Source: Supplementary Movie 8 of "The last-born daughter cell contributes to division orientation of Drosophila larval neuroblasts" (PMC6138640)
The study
The authors image neural stem cells (neuroblasts) in whole brains dissected from early third-instar Drosophila larvae and kept alive in culture. A neuroblast divides repeatedly, each time producing a smaller daughter cell (ganglion mother cell, GMC). They use live imaging, laser ablation and genetics to ask what sets the orientation of successive divisions.

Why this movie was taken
It is part of the description of the contact between a neuroblast and its daughter cells; no ablation or RNAi is mentioned for it. Worniu-GAL4, active in neuroblasts, drives PH::GFP, a plasma membrane marker that binds PI(4,5)P2 (grey). It is a single-panel confocal movie in three parts: a time-lapse through two successive divisions, with a clock (hh:mm:ss); then a high-resolution series of slices stepping through the volume of the neuroblast, so changes there are depth, not time; then a 3D reconstruction of that volume, labelled "3D". The frame interval is not stated for this movie. Scale bar 5 µm.

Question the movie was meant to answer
What does the plasma membrane of the neuroblast look like over the cell cycle and in three dimensions, including where it touches its daughter cells?

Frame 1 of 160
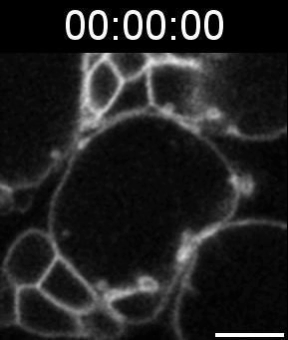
The large cell in the centre is a larval neuroblast, about 13 µm across, a stem cell that divides asymmetrically again and again. At each division it keeps most of the volume and self-renews, while a small GMC buds from its basal side and typically divides once more to give neurons or glia. In other work, an apical Par complex and basal fate determinants polarise the cell, and the spindle aligns with that axis, so successive daughters tend to emerge near one another and build up as a cluster. The study asks what keeps that orientation constant; this movie examines the membrane where mother and daughters meet.

PH::GFP binds PI(4,5)P2 and so outlines the plasma membrane. Worniu-GAL4 acts in neuroblasts, so the small labelled cells have probably inherited driver or reporter from their mother. Such cells press against the neuroblast on two sides, and lineage cannot be assigned from one slice; larger neighbours are probably other neuroblasts.

The neuroblast looks to be between divisions: it has no cleavage furrow, and its outline is angular, moulded by its neighbours rather than rounded as in mitosis. Its membrane is thin where free but brighter at contacts, partly because two membranes lie together. Beside one small cell indenting its lower edge, possibly a recent GMC, the membrane forms a thick interface ending in a small loop, suggesting a folded or interdigitated contact.

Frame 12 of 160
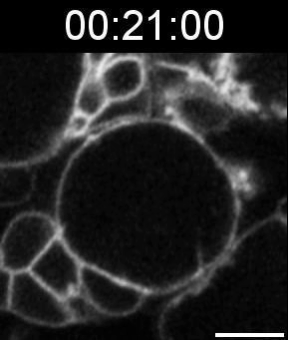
The neuroblast is rounding up, probably on entering mitosis. Over 21 minutes its angular outline becomes almost circular: the dents made by the large neighbour and by the small cell beneath it disappear, and both boundaries now bow outward from the neuroblast. In other mitotic cells, Rho-driven actomyosin tension and internal pressure stiffen the cortex in this way; without a chromosome or spindle marker, the stage remains an inference.

The membrane beside the small cell was ruffled early on. The folds then became confined to the edge of that contact and the adjoining border, leaving by 21 minutes a smooth interface and one thin spike pointing into the neuroblast. This supports a folded contact, whose spare membrane may have been drawn taut, although folds could also have left the plane. The small cell stays attached, so rounding reshapes the contact without breaking it. A membrane tuft persists on another flank.

The large neighbour above that flank probably divides meanwhile. Its own folds disappear as it takes a smooth, round outline from 7 to 14 minutes; at 17:30 a small cell lies between it and the neuroblast, and by 21 minutes bright folds have reappeared where that cell meets it. A shifted section is less likely, because the cells below hardly change.

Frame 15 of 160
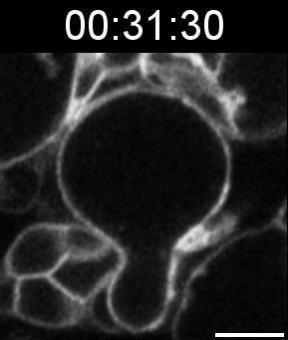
The neuroblast is now in cytokinesis, which confirms that the earlier rounding was mitotic. It stayed spherical through 28 minutes, then within one 3.5-minute interval lengthened from about 12 to 17 µm and pushed out a bud roughly 4.5 µm wide, so the new GMC will be much smaller than its mother. The neck is still open, about 3.5 µm across. In other work, spindle and polarity signals concentrate myosin at a basally shifted furrow while the apical cortex relaxes, and pressure then inflates the mother's side; the speed here fits that.

The bud emerges beside the existing small cells, between them and the large neighbour. The small cell that lay under the neuroblast is reduced to a sliver against the bud, probably pushed aside or partly out of plane. This supports successive daughters being placed together.

A thick, folded membrane patch now sits at one side of the furrow, possibly surplus membrane gathered by constriction. The earlier spike is gone; a brief internal spot cannot be traced to it.

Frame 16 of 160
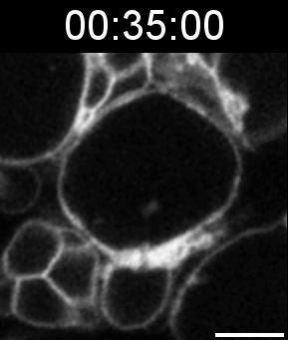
The neuroblast has closed its furrow and partitioned off a new GMC. The 3.5 µm neck of the previous frame is now a continuous membrane interface, made within 3.5 minutes. The GMC is nearly 5 µm across and the neuroblast about 12–13 µm, so most of the volume stays with the stem cell. Without a cytoplasmic marker, final abscission cannot be judged. The narrow dimmer break midway along the interface may mark the midbody or remaining bridge.

PH::GFP is now strongest at this contact, in a band about 1.5 µm thick, far more than two flat membranes would give. The patch at one side of the furrow now continues into this band, which fits surplus membrane folding as the ring closed; local PI(4,5)P2 enrichment, known in other cells' furrows, could add to it.

The neuroblast is already losing its round shape and flattening against its neighbours, probably as mitotic cortical tension falls. The GMC settles directly beside the existing small cells, extending the cluster.

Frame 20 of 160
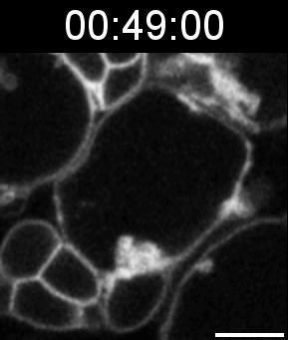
The neuroblast is back in interphase and its contact with the new GMC has become a convoluted membrane mass. Within 3.5 minutes of closure, the flat band gathers into ruffles that push into the neuroblast; by 42 minutes they form a compact mass about 3 µm across, which keeps changing shape. The GMC stays smooth on its free sides. Because PI(4,5)P2 is normally lost soon after endocytosis, this PH::GFP-rich mass is more likely folded plasma membrane than internalised vesicles, though whether it belongs to mother, daughter or both is unresolved. The dim gap in the band did not persist, so the suggested midbody remains unsupported.

A second patch separates from the band and moves along the neuroblast's flank.

The neuroblast grows more angular, consistent with a softened cortex. Between 45.5 and 49 minutes, the large upper neighbour across from that flank, a different cell from the one that probably divided earlier, abruptly bulges into it, probably by rounding for mitosis; the nearly unchanged GMC cluster argues against a large focal shift.

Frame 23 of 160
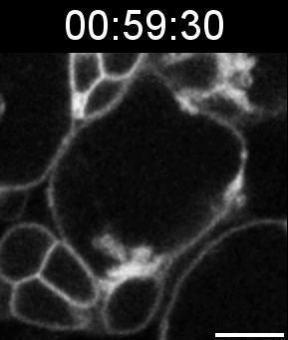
The neuroblast and its newest GMC are remodelling the folded membrane between them. The compact mass first extends a broad lobe into the neuroblast, then by 56 minutes a thin, beaded projection about 4 µm deep, and by 59.5 minutes two shorter lobes above a bright band along the GMC. Change within each 3.5-minute interval suggests active, probably actin-driven remodelling, though a projection may also tilt through the plane. The projections could be GMC protrusions or neuroblast infoldings. Older cells in the cluster meet the neuroblast at smooth, thin interfaces, so in this slice the folding marks the youngest contact. A small cell at the upper flank shows similar convolutions facing another large cell, possibly a second mother–daughter contact.

The patch on the neuroblast's flank persists but narrows.

The upper neighbour's bulge is gone by 52.5 minutes and the neuroblast fills the space; so brief a bulge weakens my mitotic-rounding reading, unless it caught only the end of mitosis.

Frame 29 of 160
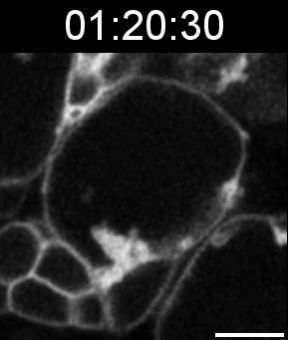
The neuroblast remains in interphase, maintaining and reshaping its folded contact with the newest GMC. About 45 minutes after furrow closure, the folds still push some 3 µm into the neuroblast, now as a dense, branched mass. They therefore outlast cytokinesis, and excess furrow membrane alone would not readily explain their continued reshaping. A rounded piece that looks isolated at 1:06:30 is next to the mass again 3.5 minutes later, so it was probably a projection bending through the plane rather than a vesicle. The GMC itself changes from round to wedge-shaped, moulded between its neighbours, and a small cell comes into view between it and the older cluster, perhaps the earlier displaced sliver.

The flank patch swells, spreads until it nearly joins the GMC contact at 1:10, then shrinks, suggesting that mobile folds can extend beyond the interface.

The neuroblast's upper apex smooths into a dome by 1:17 as an adjoining small cell thins to a slit. This could be early rounding, but the convoluted upper-flank cell also recedes, so neighbour movement or focal drift is possible.

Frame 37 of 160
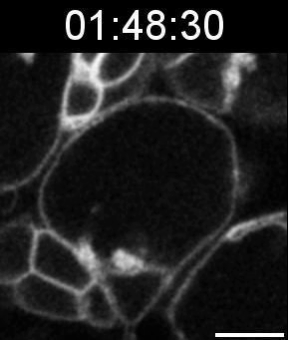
The neuroblast is still in interphase and is redistributing the folded membrane at its contact with the GMC. Until about 1:41 the folds remain a broad, changing mass of nearly constant area; by 1:45 they have drawn apart into two clumps joined by a thin bridge, and by 1:48:30 the bridge is faint or gone and the folded area in this plane has fallen by about a third. One clump, about 2 µm wide, stays mid-interface; the other sits where neuroblast, GMC and older cluster meet and spreads onto the older cell's border, so folding is not strictly confined to the youngest contact.

The flank patch also fades to almost nothing, and the angular corner above it smooths into a curve. Spare membrane could be starting to be drawn into the surface, as in the first cycle, but the drop is brief and partial, and folds leaving the plane would look the same: neighbouring cells' profiles change too.

The neuroblast is not yet spherical. Its border with the GMC flattens as the GMC becomes triangular, so mitotic entry is not established.

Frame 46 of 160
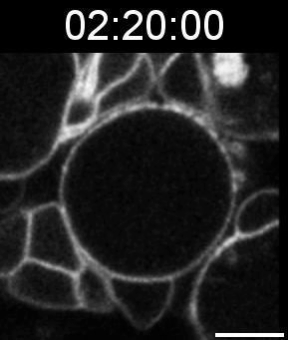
The neuroblast has rounded up for what is probably its second mitosis, and its folded contact with the GMC has been smoothed out. The folds first recover, spreading by 2:02:30 into a band along the GMC while a second patch creeps along the older cluster's border, and they still ruffle at 2:09:30. By 2:13 they are gone, within one 3.5-minute interval, as the neuroblast becomes a sphere about 12.5 µm across. The GMC stays attached, its border now curving around its mother. A folded mass in the large cell above persists, which argues against a general loss of folds in the tissue and fits control by each cell's own cycle.

Rising cortical tension could be pulling the reserve taut, though this movie cannot measure it. Over the same minutes PH::GFP brightens by more than half on the side opposite the GMC. In other neuroblasts, membrane features move toward the apical pole and deform daughter contacts in early mitosis (PMC8174105), and apical PH::GFP rises until anaphase (PMC10331462), so membrane may instead be carried away from the contact; overlapping neighbour membranes could add to the apical signal.

On the free flank, a looped membrane sheet grows outward from 1:59, then shrinks to small tufts.

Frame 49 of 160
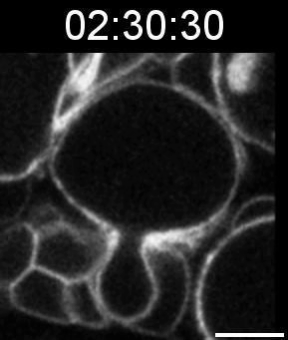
The neuroblast is dividing asymmetrically again, 119 minutes after the previous open-furrow frame. It stays nearly spherical until 2:23:30, tapers toward the GMC cluster at 2:27, and by 2:30:30 has a bud about 4 µm wide and 6 µm long, joined by an open neck just under 2 µm across. This confirms that the second rounding was mitotic.

The bud grows between the older cluster and the last GMC, pushing that GMC aside into a crescent. Successive daughters therefore emerge at nearly the same site. Inherited polarity or a cue from the GMC contact could explain this; imaging alone cannot separate them.

A thick PH::GFP wedge appears at the furrow beside the last GMC, with a smaller patch opposite, so folded membrane reappears during constriction. Meanwhile the apical signal weakens and the flank loop flattens. In other neuroblast work, apical membrane spreads basally in anaphase; these reserves probably supply the extra surface here, although direct transfer is not visible.

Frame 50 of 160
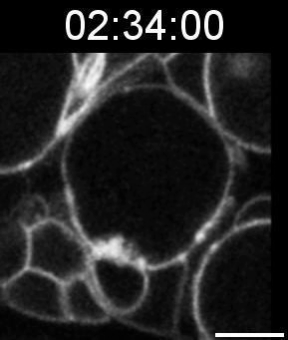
The neuroblast has closed its furrow and partitioned off a second GMC, still wedged between the older cluster and the previous daughter. Within 3.5 minutes the neck of just under 2 µm is replaced by a continuous membrane interface, and the elongated bud becomes a rounder cell about 4 µm across. The neuroblast narrows from about 14 to 12 µm while bulging basally, probably as constriction ends and cortical tension redistributes; abscission itself cannot be judged.

The new contact is already folded: a PH::GFP-rich mass rises about 2 µm on the neuroblast side, whereas the GMC's free membrane stays smooth. After the first division, the closed contact appeared as a flatter band before it ruffled. The previous GMC's border with its mother is now thin, and the thick wedge there has gone apart from small bright spots. Folding is therefore re-established at the youngest contact, perhaps because furrow closure gathers membrane there, although direct transfer from the wedge is not resolved.

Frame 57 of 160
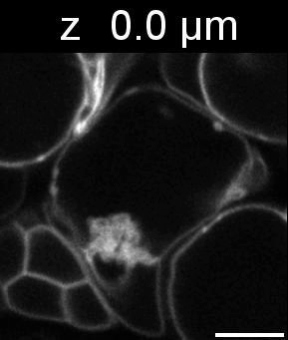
The neuroblast has left cytokinesis and is rebuilding its folded contact with the new GMC. By 2:37:30 the PH::GFP-rich mass has grown from about 2 to 3 µm deep and put out a looped lobe, and the upper cortex has begun to turn angular. The view then switches to the first slice of the high-resolution volume, at an unstated later time. Here the neuroblast is angular, as expected in interphase, and the mass is about 3.5 µm deep, with fine internal texture suggesting many tightly packed folds rather than one thick membrane. Its base continues over the previous GMC's border, so folding centres on the youngest contact without being confined to it.

The new GMC looks smaller, probably because this slice cuts it off-centre. A sheet-like tuft also lies on the free flank.

Paired membranes run about 1 µm apart between this lineage and the large neighbour. The dark gap could hold unlabelled cortex glia, which wrap neuroblast lineages in other work.

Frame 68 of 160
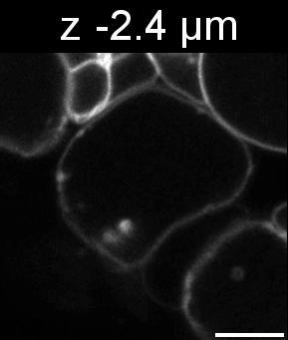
These slices step through depth, so the neuroblast itself has not changed; what emerges is how its folded contact is built. The folds form a three-dimensional mass of rounded lobes that overhangs the edge of the newest GMC. At z 0 the mass caps the GMC. By −1.6 µm the GMC has tapered to a loop about 1 µm wide, while two lobes of the mass persist above it. By −2.4 µm the GMC is out of section and the lobes have shrunk to two spots surrounded by neuroblast cytoplasm. Followed slice by slice, these spots connect back to the mass, supporting my reading that isolated pieces in the time-lapse can be projections rather than vesicles. Which cell's membrane forms them remains unresolved.

The free-flank tuft ends by about −1.6 µm, so it does not extend into these slices. The upper slit opens into a small cell about 3 µm wide, showing that focal drift alone could explain its earlier thinning. The space beside the large neighbour widens to 2–3 µm, and by −2.4 µm a very faint PH::GFP-bearing membrane closes it at both ends. It therefore looks more like the profile of a weakly labelled cell than an empty gap filled only by unlabelled glia, though glia may lie alongside.

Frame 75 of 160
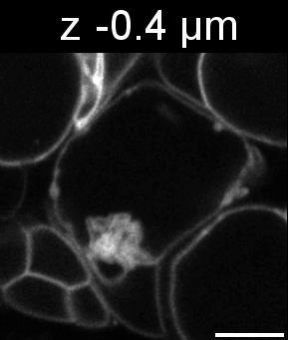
The neuroblast is unchanged, because the scan reaches −2.8 µm and then steps back through the same slices. The return passage shows how its folds attach. The lobes persist as faint tips even at −2.8 µm, the deepest slice on this side. From these tips inward, two lobes join by −2.0 µm, become lobes with dimmer centres near −1 µm, and by −0.4 µm merge into a crinkled mass about 4 µm across. The mass is therefore an array of blind-ended projections or folded sheets rooted at the daughter contact, and it is broader than the 2.5 µm GMC profile beneath it. Its base also tapers along the previous GMC's border. Dim centres fit hollow folds, but cannot show whose cytoplasm fills them.

Toward the small cells at its upper flank, the neuroblast's border splits into two parallel membranes, with no comparable folding. Proximity to small cells alone therefore does not produce this architecture. The large neighbour's isolated ring, seen only in the deepest slices, could be a vesicle or a fold tip.

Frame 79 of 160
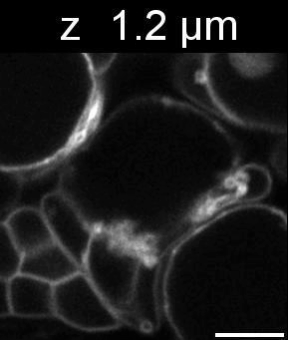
Still depth, not time: these slices on the other side of the starting plane show that the neuroblast carries a second large membrane elaboration, away from its newest GMC. The flank tuft is only the edge of it. By 1.2 µm it is a folded sheet about 5 µm long, with ring-like folds beside a thin-walled loop 2–2.5 µm across. Because a looped sheet grew and shrank here in the time-lapse, this is probably a dynamic protrusion with a membrane reserve, although a small cell's profile cannot be excluded.

The newest GMC opens from a small loop to a profile about 3.5 by 5 µm, confirming that the first slice caught it off-centre. Its folds now penetrate only about 2 µm instead of nearly 4, but cap almost the whole interface in this slice and reach over the previous GMC.

At the upper flank, the neuroblast's thin membrane diverges from a layered, PH::GFP-rich band that stays against the large neighbour, so those folds probably belong to the neighbour's lineage.

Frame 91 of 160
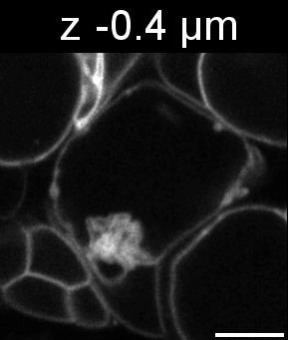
This is still depth, not time: the scan reaches 2.8 µm and returns, and it shows that the daughter-contact folds are bounded. Where the newest GMC widens to about 4 µm at 2.0 µm, its border with the neuroblast is mostly thin, with only a bright spot at the cell junction and a small bump. On the way back, the folds cover the border by 1.2 µm and reach deepest into the neuroblast between 0.4 and −0.4 µm. With the tips at −2.8 µm, they span roughly 4 µm in depth, so they occupy one side of the contact.

The flank elaboration becomes layered sheets at 2.0 µm that run without a break down to the corner where newest GMC, previous GMC and neuroblast meet. The sheets' dimmest stretch is about 1.5 times as bright as the same border at 1.2 µm, so the two reserves probably join there, although obliquely cut neuroblast membrane adds haze. The flank loop opens by 2.8 µm to about 5 by 2 µm, making a small cell more plausible than I suggested, though a broad protrusion remains possible.

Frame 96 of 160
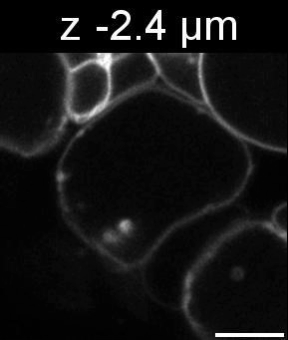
The neuroblast has not changed, and nor has the recording: the same stack is shown again, so the returning anatomy cannot tell us whether the folds stayed in place. What stands out on this pass is how far the folds reach past the daughter. The newest GMC closes to a small loop by −1.6 µm and the older cluster fades out, yet two rounded lobes continue, shrinking by −2.4 µm to spots about 1–2 µm inside a thin, smooth neuroblast border.

The lobes therefore run sideways into the mother's cytoplasm, beyond the GMC's edge. If they are continuous with the surface, as their roots suggest, neuroblast membrane must line them; their cores could hold GMC protrusions or only narrow extracellular space, which PH::GFP alone cannot tell apart. The border facing the small upper-flank cell stays unfolded, again suggesting that the folds are specific to certain contacts.

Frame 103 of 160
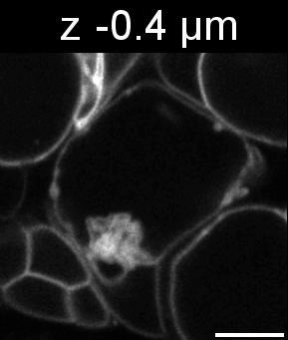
The neuroblast has not changed: this is the same stack again, played back toward the starting plane, so the return of every fold says nothing about stability.

The fold mass is again rooted at the newest GMC: faint tips at −2.8 µm join into rounded lobes by −1.2 µm, then a crinkled mass about 4 µm across at −0.4 µm, wider than the GMC loop beneath.

Against the upper-flank cells, by contrast, the neuroblast keeps a thin border. Its membrane and theirs lie close together at −2.4 µm, then part around a narrow dark gap by −1.2 µm, while the stronger PH::GFP stays with those cells. Unlabelled cortex glia, which wrap whole lineages in other work (PMC10635556), could fill this gap. A lineage boundary would explain the lack of folding here, but that remains a guess.

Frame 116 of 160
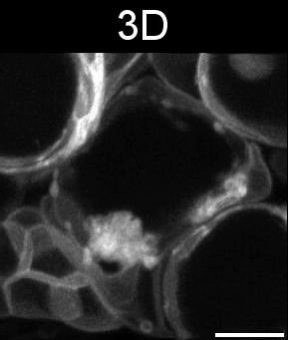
The neuroblast itself has not changed. The scan reaches 0.0 µm, then a 3D view builds up a slab of the recorded volume slice by slice, showing how its membrane elaborations fit together. The slab runs only from about −0.8 to 1.2 µm.

Within it, the folds cut separately in the slices join into one knobbly, cauliflower-like mass about 5 µm wide that reaches almost 4 µm into the neuroblast. It overhangs the newest GMC and continues over the previous GMC's border. This supports a cluster of blind-ended folds rooted at the daughter contacts rather than scattered vesicles, and most of the neuroblast's interior stays dark. Such folding probably gives mother and daughter a large shared surface, but the view cannot show which cell extends into which.

The flank elaboration becomes a second dense ridge about 5 µm long, beside the thin-walled loop. The border between it and the daughter-contact mass is only faintly labelled here over some 3–4 µm, but the slab leaves out the planes around 2 µm where bright sheets bridged them, so this gap does not show that the two reserves are separate.

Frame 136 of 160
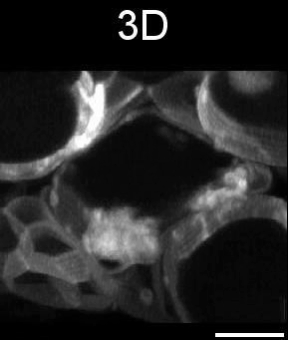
The neuroblast has not changed; the recorded slab is tilted one way, brought back, then tilted the other way, so the shifts come from viewing angle. The daughter-contact folds keep their coherence from each angle. One tilt shows a taller lobed mass with a small shelf running toward the previous GMC, and the opposite tilt fills in that side to give a solid-looking, knobbly mass just over 5 µm wide. The lobes therefore sit at different depths on a shared base at the daughter contacts, and the mass is not a flat sheet seen edge-on.

The flank ridge stays separated from this mass by about 2 µm of weakly labelled border at both tilts. That separation holds only within this 2 µm-thick slab: tilting cannot reveal the bridging sheets seen in slices it does not include, so it leaves open whether the reserves join.

Bright specks at the neuroblast's upper border move with its obliquely viewed membrane, so they are probably small surface folds. A fainter pair separates from that border in the last tilt and could be vesicles or fold tips. Most of the interior remains dark, so the elaborations are local.

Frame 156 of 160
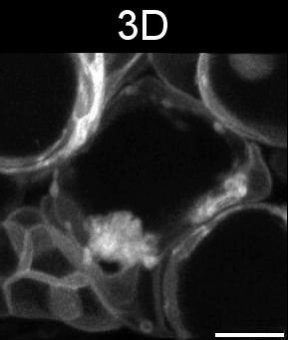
The neuroblast has not changed: the same slab returns to a face-on view, tilts again as it did the first time, then comes back, so this is viewing angle rather than time. The daughter-contact mass, about 5 by 4 µm, resolves into a rounded dome rooted over the newest GMC and a lower shelf over the previous GMC. The two stay joined at every angle, so folding at both daughter borders probably forms one continuous elaboration.

Cells of the older cluster meet one another along smooth, thin walls, even where tilting exposes them as broad sheets. Folding is therefore not a general feature of this lineage's contacts; it is concentrated where the neuroblast meets its recent daughters. That interface could carry a positional cue for the next division, but this movie cannot test it.

The faint pair near the neuroblast's upper border shifts relative to the sloping membrane as the view tilts. It therefore lies at another depth, though vesicles and fold tips remain indistinguishable.

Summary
The neuroblast, a stem cell, twice rounds up, buds off a small GMC and returns to interphase, while PH::GFP reports its plasma membrane. It rounds by 21 min, has an open asymmetric furrow at 31:30 and closes it by 35:00. In interphase it becomes angular, and its contact with the new GMC gathers into a convoluted membrane mass that changes shape between 3.5-minute frames for about 95 minutes, thinning briefly near 1:48. The folds smooth out between 2:09:30 and 2:13 as the neuroblast rounds again, perhaps because cortical tension draws them taut or membrane moves apically. The second open furrow appears at 2:30:30, 119 minutes after the first, and closes by 2:34:00. This GMC emerges between the older cluster and the previous daughter, along an axis within about 10° of its sister's in this plane, and folding returns at once. The later volume shows a lobed mass rooted at the two newest daughters' contacts. The movie does not show what drives the folding or whether it orients division.

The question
The movie answers this clearly for form, not for mechanism. In interphase the neuroblast's membrane is thin and angular but elaborately folded where it meets its recent daughters (frames 17–43). In mitosis it is smooth and nearly spherical, with small tufts remaining (frames 13–14 and 44–48), and thick membrane reappears at the furrow (frames 15–16 and 49–50). In three dimensions the daughter-contact folds form a knobbly mass about 5 by 4 µm, with blind tips reaching into the neuroblast, covering one side of the newest contact and part of the previous one (frames 57–91 and 110–156). Older cells meet along smooth walls. One membrane label cannot show which cell forms the folds. Only one neuroblast is followed through both divisions, though a neighbour probably rounds, loses its folds and regains them at a new small cell (frames 7–12).

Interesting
The daughter-contact folds vanish at each mitosis and return as the furrow closes. They may be a membrane reserve used for rounding and division. I am confident of the timing: another neuroblast of the study, reconstructed in 3D, loses its basal folds on rounding too, so drift out of the plane is an unlikely cause. I am less sure of the function. Fast volumetric imaging with a spindle marker, while altering Rho or myosin activity, would test it.

The neuroblast's free flank carries a second folded ridge about 5 µm long, beside a thin-walled loop. The 3D view shows it apart from the daughter-contact mass, but that view covers only about 2 µm of depth; slices near 2 µm show bright sheets joining the two. One membrane system may therefore run from the daughters along the flank. The ridge is clear, but the loop could be a small cell. Labelling cortex glia and single neuroblast clones would decide.

The previous GMC's border is thin at 2:34:00, yet in the later volume folds cover it. Folding may spread from the youngest contact, or rebuild wherever mother and daughter adhere. I am moderately sure, since the planes may differ. A companion movie shows Cindr::GFP at this interface and on its extensions, so a local scaffold could be involved. Labelling mother and daughter separately, with electron microscopy, would show whose membrane folds.

